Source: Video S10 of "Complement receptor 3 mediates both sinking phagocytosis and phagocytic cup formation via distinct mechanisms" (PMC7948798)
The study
The authors present coated human red blood cells to resident peritoneal macrophages from wild-type or knockout mice, and use live 3D spinning disk confocal imaging to test how Fcγ receptors, complement receptors and their signalling partners act in particle uptake.

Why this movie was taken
It tests a macrophage lacking both ITAM adaptor proteins, the Fc receptor γ chain and DAP12 (Fcer1g/Tyrobp double knockout). The red blood cells carry IgM and complement C3b/iC3b; Fcγ receptors do not recognise IgM. Green: macrophage surface, labelled with Alexa Fluor 488 anti-F4/80 antibody. Red: red blood cells, cytosol loaded with pHrodo Red, a pH-sensitive dye that brightens as pH falls. Single panel: surface-like 3D reconstructions from 22 two-channel z-stacks, one every 15 s (about 5 min in all). No clock is printed. The label on the white grid appears to read 1 unit = 2.55 µm.

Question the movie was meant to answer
Without these two adaptors, what happens to a coated red blood cell touching the macrophage, and what does the macrophage surface do around it?

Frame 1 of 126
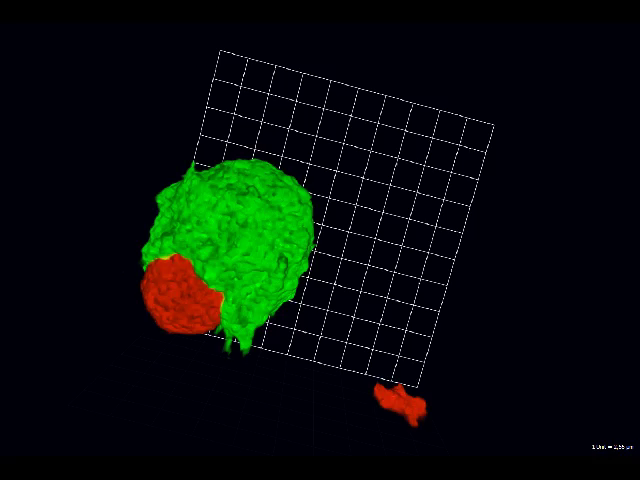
The system is a resident peritoneal macrophage meeting complement-opsonised prey. IgM on the red blood cell fixes complement and leaves C3b/iC3b on its surface. Macrophages are known to bind iC3b mainly through the integrin CR3 (CD11b/CD18), with CRIg another possible receptor here. Because Fcγ receptors do not recognise IgM, complement receptors should dominate. Binding must then be converted into actin-driven engulfment, in which membrane advances around the prey and seals it into a phagosome that later acidifies. In other leukocytes, β2 integrins can signal through FcRγ and DAP12, whose phosphorylated ITAMs recruit the kinase Syk. This macrophage lacks both adaptors, so the movie tests whether a bound cell can still be engulfed without them.

At the start, the macrophage is rounded, with a ruffled F4/80-labelled surface, and a red blood cell is already lodged against its flank. The macrophage surface follows the prey along a curved border, suggesting close contact or an early, shallow cup, but much of the red blood cell remains uncovered. Thin projections extend beside the contact; one frame cannot show whether they are reaching for prey. Visible pHrodo does not by itself mean acidification, since the dye has baseline fluorescence. A separate, irregular pHrodo-labelled body, probably part of another red blood cell, lies out of reach.

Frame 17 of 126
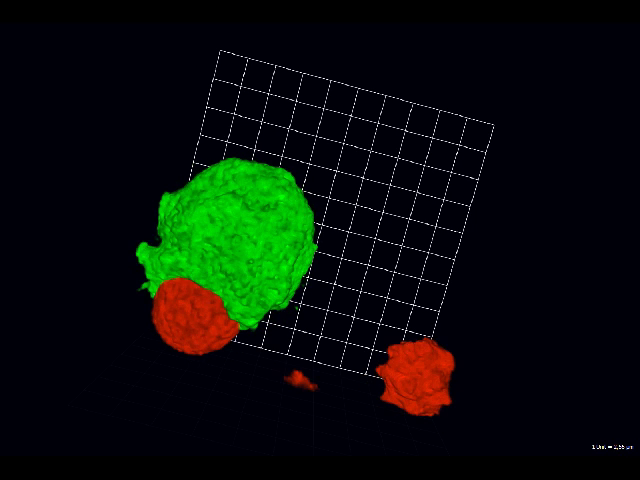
The macrophage is actively remodelling its membrane around the bound red blood cell, but has not turned this into engulfment. Over about 30 s, two stacks, it withdraws the thin projections on one side of the contact. On the other side it pushes out a long pointed process, which by the next stack is replaced by a shorter, ragged lobe. Such rapid turnover probably reflects actin assembly and retraction, so losing FcRγ and DAP12 has not abolished protrusion. These processes pass beside the prey without spreading over its exposed face.

The red blood cell shifts about 2 µm, partly outward, yet stays against the flank, consistent with adhesion through complement receptors, probably CR3. Its exposed area grows by about 10% as the membrane lip that overlapped it at the start gives way. The first shallow cup is therefore loosening slightly rather than deepening, or the prey is turning in place; it is too early to call uptake blocked.

The distant body now appears as a whole, spiky red blood cell, probably settling into the imaged volume, as earlier suspected; it remains untouched. A small piece of another red blood cell comes into view below the macrophage.

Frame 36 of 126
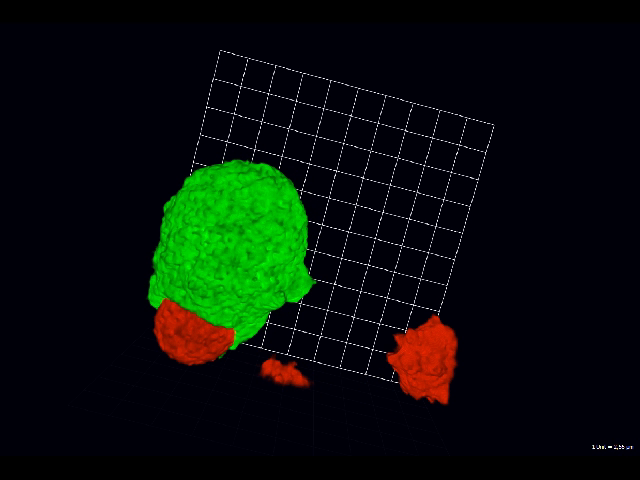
The macrophage now appears to be turning adhesion into engulfment. Over about 60 s, four stacks, its F4/80-labelled edge moves from behind the red blood cell's rounded inner end to a nearly straight line across the prey, leaving an outer dome exposed. Membrane also lines both flanks, and the cell body lengthens toward its target. The edge gains nearly 2 µm on the prey, while the prey itself is not pulled in but moves about 1 µm outward. In this view the advance is therefore membrane protrusion rather than sinking; movement along the line of sight cannot be judged. This revises the previous note: the cup is deepening, so FcRγ and DAP12 are not strictly needed for this step. C3b/iC3b bound by CR3 probably guides local actin assembly through another signalling route.

Away from the contact, the macrophage extends two thin spikes, withdraws them within a stack or two, and later raises a blunter lobe, so protrusion is not confined to the prey. The spiky unbound red blood cells keep changing orientation, unlike the held one.

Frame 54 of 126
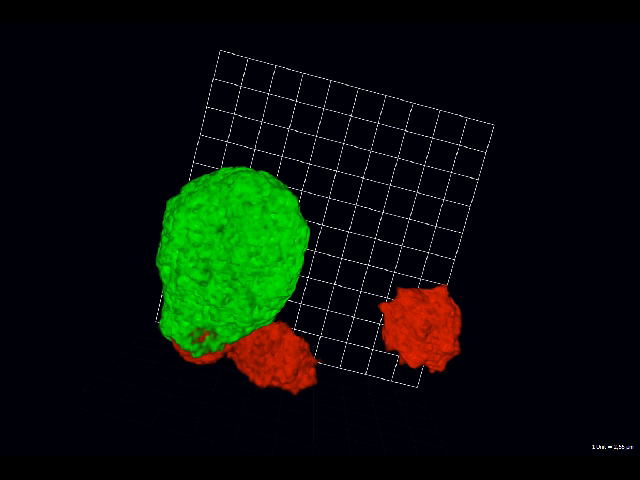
The macrophage is now close to enclosing the red blood cell, and its cup is closing by membrane advance. Over about 45 s (three stacks), the F4/80-labelled rim sweeps roughly 3 µm across the exposed dome, then covers more of the outer flank, leaving only a thin crescent bare. The prey's far end barely moves, so sinking contributes little at this stage. The rim is ragged at first, and a small patch of prey still shows through the new sheet. That patch could be an unfilled gap between merging protrusions, or membrane too thin or sparsely labelled to be reconstructed. Actin assembly probably drives this rim, so cup extension can proceed without FcRγ or DAP12; sealing is not yet shown.

Meanwhile the macrophage withdraws its blunt side lobe and smooths out, perhaps releasing membrane for the cup. A second, spiky red blood cell arrives beside the cup and seems to touch the macrophage, but shows no covering membrane.

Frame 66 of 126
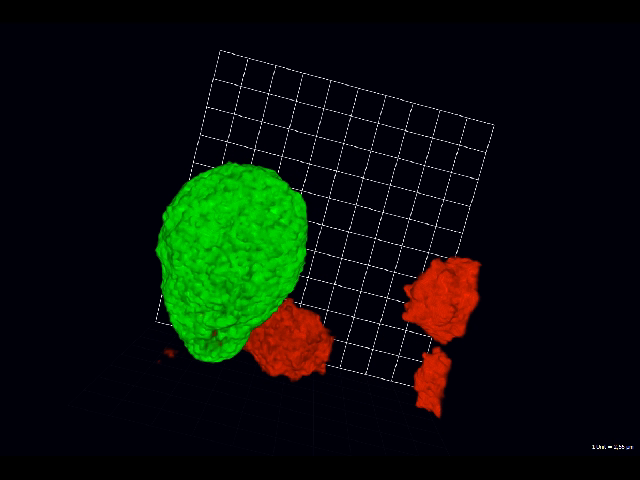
The macrophage is finishing its cup: in about 30 s (two stacks), membrane covers nearly all of the red blood cell's remaining exposed surface. The rim first crosses the thin outer crescent, while the ragged patch where prey shows on the near face widens. By the next stack it has shrunk to one or two tiny spots. Because the patch spreads before it disappears, it need not be a simple hole filling in. It may be a newly spread sheet too thin or sparsely labelled with F4/80 to be reconstructed, which then thickens; a wild-type macrophage from the same study keeps showing prey faintly through an otherwise complete covering. The prey-containing end remains a protruding, tapered bulge, so membrane has mostly grown around the prey rather than drawn it deep into the cell. Near-complete enclosure shows that cup closure can proceed without FcRγ or DAP12, presumably from complement receptors through another route. Final membrane fission is not resolved, and a covered surface cannot report acidification.

The second red blood cell shifts roughly 2 µm but stays against the macrophage, suggesting possible tethering, yet no cup forms around it. Another unbound red blood cell enters farther away.

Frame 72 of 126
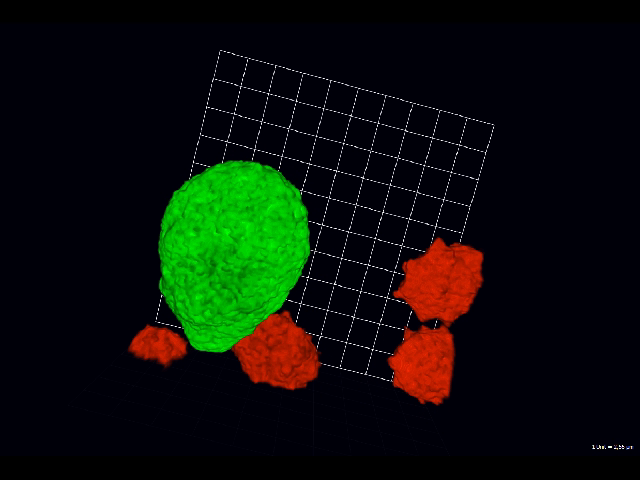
The macrophage has now completed its covering of the first red blood cell, as far as F4/80 can show. Within about one stack (15 s), the last small spots of visible prey disappear, leaving a continuous labelled surface. Either the last gaps have closed or a thin part of the new membrane has thickened. In both cases a complement-opsonised cell can be enclosed without FcRγ or DAP12. Membrane fission probably follows or is under way, but a surface label cannot separate a sealed phagosome from a tightly closed cup.

The prey-containing bulge shortens by a little under 1 µm and blends more smoothly into the cell body. The macrophage may be starting to draw the prey inward, perhaps by actomyosin contraction, though one stack is weak evidence.

The second red blood cell shifts about 1 µm along the macrophage but stays in contact, still without a cup. Another, previously just specks, rises into view on the bulge's opposite side, probably settling into the imaged volume; contact is uncertain.

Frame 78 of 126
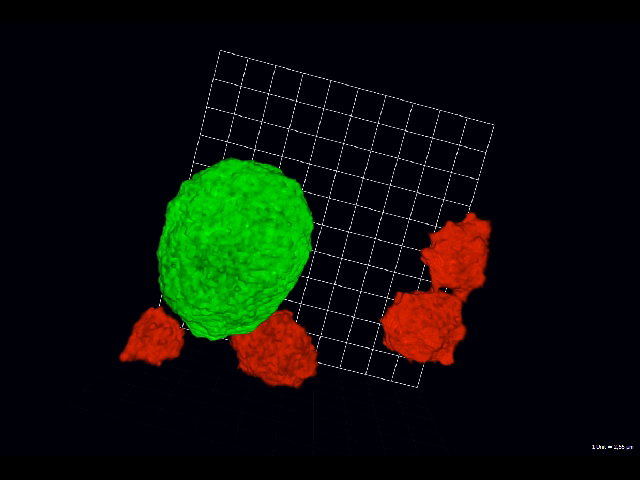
The macrophage now seems to be drawing the enclosed red blood cell into its body. Within about one stack (15 s), the prey-containing bulge retreats by roughly 1 µm and its shoulders disappear, while the whole cell becomes broader and rounder. This continues the shortening seen one stack earlier, so the inward movement now looks real. Actomyosin contraction, or cortical tension restored once the cup's actin disassembles, probably drives it. No prey reappears at the surface, so the covering is holding without FcRγ or DAP12, although membrane fission still cannot be seen.

The second red blood cell barely moves as the macrophage edge retracts beside it, and still shows no cup; touching prey is evidently not enough to trigger immediate uptake. The red blood cell on the opposite side comes further into view, with contact still uncertain. The two distant cells reorient and drift by 2–3 µm while staying linked, perhaps agglutinated by multivalent IgM.

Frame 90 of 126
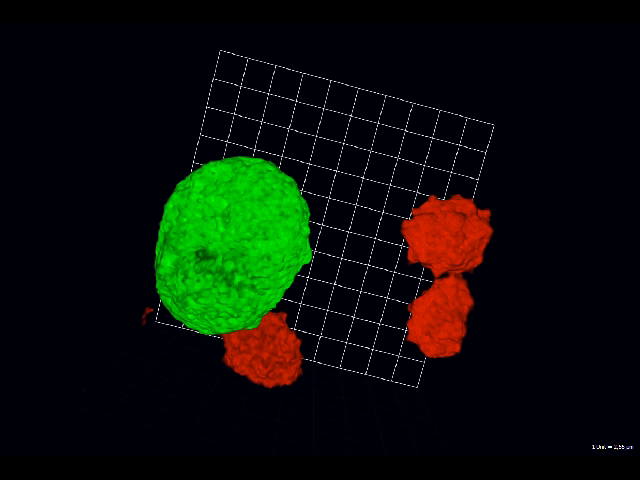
The macrophage is keeping its enclosed red blood cell inside and settling back to a rounded shape. Over about 30 s (two stacks), no prey reappears and the former bulge retreats only about 0.5 µm more, so most of the visible inward movement is over. A shallow pit gradually deepens on the near face, toward the prey-containing end. It may be membrane folding as cortical tension redistributes, or just sparse F4/80 labelling; no prey shows through it. A small bump on the flank suggests that local protrusion continues.

The second red blood cell slides roughly 1 µm along the macrophage but keeps contact without a cup, consistent with loose tethering. The cell on the opposite side shrinks to a speck as it leaves the imaged volume, so it was not firmly captured, and the earlier idea that it was settling in looks wrong. The distant pair rotates while staying joined, which supports agglutination, probably by IgM.

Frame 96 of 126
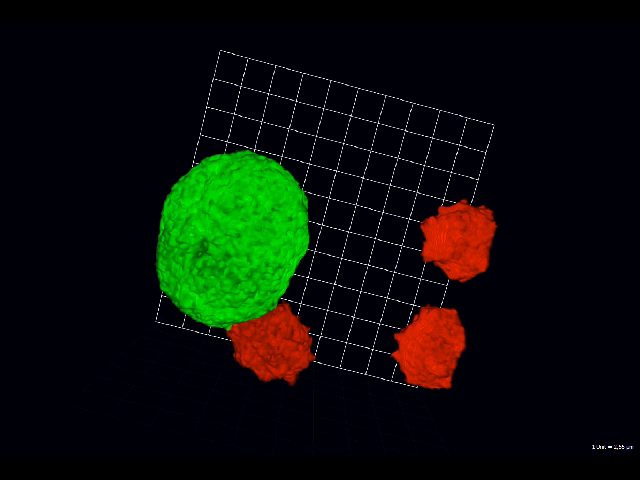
The macrophage is holding its enclosed red blood cell without further visible uptake steps. Over about one stack (15 s), no prey reappears. The small flank bump is reabsorbed, so that protrusion was short-lived. The near-face pit looks slightly shallower, which fits a passing membrane fold or patchy F4/80 labelling better than a reopening cup. Both ends of the cell move about 0.5 µm the same way, so this is a small shift of the whole body, not more inward pulling.

The second red blood cell turns and moves roughly 1 µm, yet stays against the macrophage as its edge moves away. That strengthens the case for a loose, pivoting tether, perhaps through complement receptors, but still no cup forms.

The distant pair comes apart, leaving a gap of about 2 µm. The earlier reading of firm agglutination by IgM now looks doubtful: they were weakly stuck or merely touching. The last speck of the cell on the opposite side is gone, confirming that it was not captured.

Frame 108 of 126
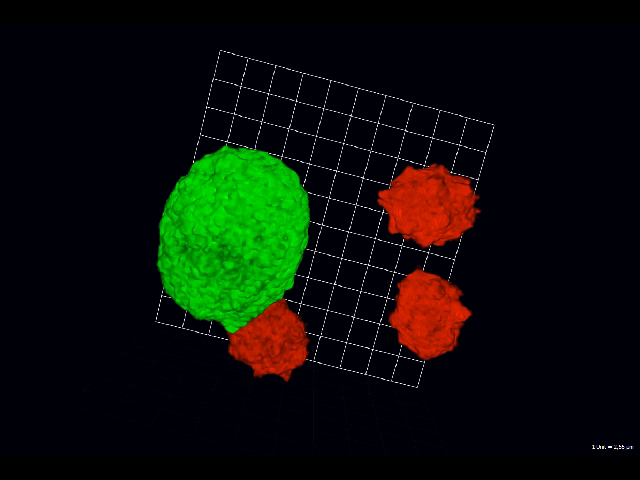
The macrophage may be starting to respond to the second red blood cell. Over about 30 s (two stacks), mostly in the second, it raises a pointed F4/80-labelled lobe, roughly 1 µm long, at one end of their contact and a smaller bump near the other. Its rounded edge becomes almost straight across the prey, while the red blood cell shifts only about 0.5 µm. Local actin assembly probably drives these lips, perhaps through complement receptors, which would make this an early, shallow cup formed without FcRγ or DAP12. A brief protrusion, like the flank bump reabsorbed earlier, could look the same. If the lips persist, the earlier contact was a delay rather than a failure to respond.

The first red blood cell stays enclosed. The near-face pit darkens, then spreads into a shallow, patchy depression without exposing prey, so reopening is unlikely. The distant red blood cells each move 2–4 µm and turn while remaining separate, as expected for unbound cells.

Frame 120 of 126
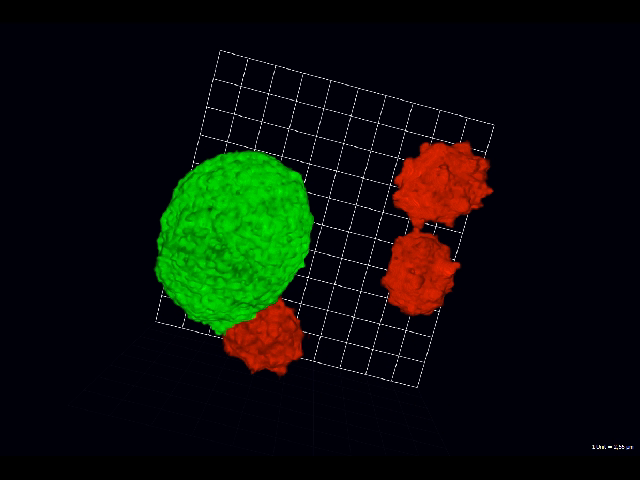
The macrophage is holding a shallow, lipped contact with the second red blood cell and gaining on it only slowly, if at all. The F4/80-labelled lobe at one end of the contact persists through two more stacks (about 30 s). In the first, it broadens into a tongue that laps roughly 1 µm onto the prey; by the second, it has drawn back to the prey's corner. The smaller bump near the other end flattens, so it was probably a passing protrusion, not a second cup lip. The prey shifts roughly 0.5 µm toward the macrophage, and the border as a whole gains no more than about 0.5 µm, which turning of the spiky prey could also produce. Stable adhesion with weak, intermittent actin assembly would fit. The first cup's rim advanced about 3 µm in 45 s, so this response is slower or stalled; lower opsonin density or fewer engaged complement receptors are possible reasons.

The first red blood cell remains covered, with only shifting patchiness over the near-face depression.

The distant pair drifts back together, apparently touching through one spike. This fits weak, reversible stickiness or chance contact better than firm agglutination.

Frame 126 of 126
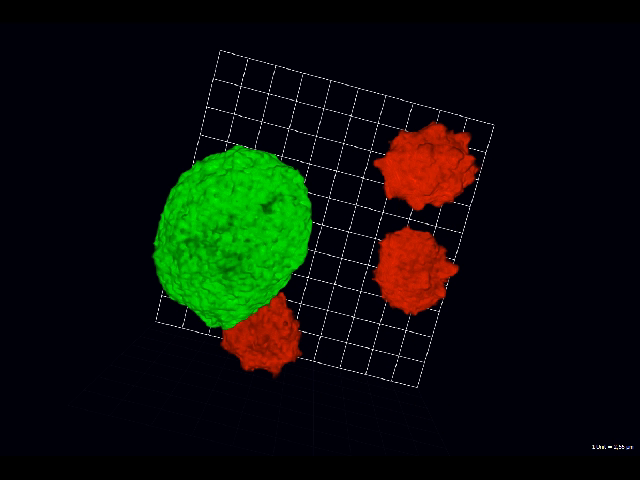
The macrophage ends the movie with its first red blood cell still covered and the second held at the surface but not engulfed. In the last stack (15 s), its lobe at the second contact becomes blunter. The membrane border stays nearly straight and gains nothing on the prey, so the early cup has stalled or was only a lipped adhesion. The macrophage shifts about 0.5 µm and the prey stays against it, consistent with adhesion, probably through complement receptors, without enough sustained actin assembly for a cup.

A small new pit opens on the near face, but no prey shows through; a membrane fold or sparse F4/80 labelling would explain it.

The distant pair separates again, mainly because one cell moves about 2 µm, supporting weak, reversible contact.

Overall, one complement-opsonised cell was enclosed by advancing membrane without FcRγ or DAP12, so neither adaptor is strictly required. With no wild-type cell here, a change in speed or efficiency cannot be judged; phagosome sealing and acidification also remain unseen.

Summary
Complement receptors on the macrophage, probably mainly CR3, bind C3b/iC3b on IgM-coated red blood cells; actin assembly is then expected to push membrane around the prey. This macrophage lacks FcRγ and DAP12. At 0:00 it already holds one red blood cell in a shallow contact, and until about 0:40 it extends and withdraws processes beside it without covering it. From about 0:45 to 1:30 its F4/80-labelled edge gains on the prey by more than 1 µm while the prey shifts about 1 µm outward, and from 1:30 to 2:15 it sweeps another 3 µm or so. By about 2:15 only a thin crescent and a see-through patch remain, and by about 3:00 the labelled covering looks continuous. Between about 2:45 and 3:45 the prey-containing bulge retreats by about 2 µm into a rounder cell body, perhaps through actomyosin contraction or restored cortical tension. No prey reappears by the end, about 5:15. A second red blood cell touches the macrophage at about 1:45 to 2:00 and stays against its edge. After about 4:15 a small lip rises beside it, laps briefly onto it and stalls. Times are estimated from frame number.

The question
Without the two adaptors, the first coated red blood cell is enclosed. The macrophage membrane forms a cup, advances across the exposed prey, covers the last visible spots and then smooths over it. Frames 18 to 36 show the cup deepening, frame 54 near-enclosure, frames 66 to 72 loss of the last visible prey, and frames 72 to 90 the bulge drawn inward. Membrane protrusion thus does most of the covering, and a sinking-like inward step follows. The movie answers clearly that this cell can cover its prey without FcRγ and DAP12. It answers only partly for completed uptake, since membrane fission and acidification are not visible. A wild-type macrophage in the study's Video S3 also covered such prey with a cup, crossing its exposed face in about 45 s. Here the main sweep took about 1 min after a slower start, but one cell of each cannot show whether speed or efficiency differs, or which receptor acts.

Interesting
First, membrane growth preceded the inward movement, although complement-coated prey are often described as sinking in. A Syk-deficient macrophage in the study's Video S9 looks different: its prey narrows as it slips into the cell. No such squeezing shows here, so cup extension may survive loss of these adaptors by a route that still uses Syk, which is a guess. For the later inward step, a burst of actin assembly after closure has been proposed to push complement phagosomes inward (PMC13142426). Moderately sure of the order; image F-actin and myosin II live, and inhibit Arp2/3, myosin or Syk in these cells.

Second, the same macrophage held another red blood cell for about 3 min without engulfing it. The first prey looked smooth and this one spiky, but smoothness may be a result of capture. In Video S9 a spiky prey rounded up over about 3 min of contact and began to enter only about 10 min after touching. The second cell may therefore be at an earlier stage rather than refused; opsonin density, or membrane already used, could also matter. The difference is clear, its cause a guess. Measure C3b/iC3b on each prey cell, follow contacts for longer, and present prey singly or in sequence.

Third, the macrophage lost its long projections as the cup closed and stayed mostly smooth. Surface folds may have supplied cup membrane, or the protrusions may simply have stopped. The wild-type cell in Video S3 still raised spikes after covering its prey, so smoothing is not a fixed consequence of uptake. Low confidence, with one cell and an F4/80 surface reconstruction. Track total area with a membrane dye, and compare cells without prey.

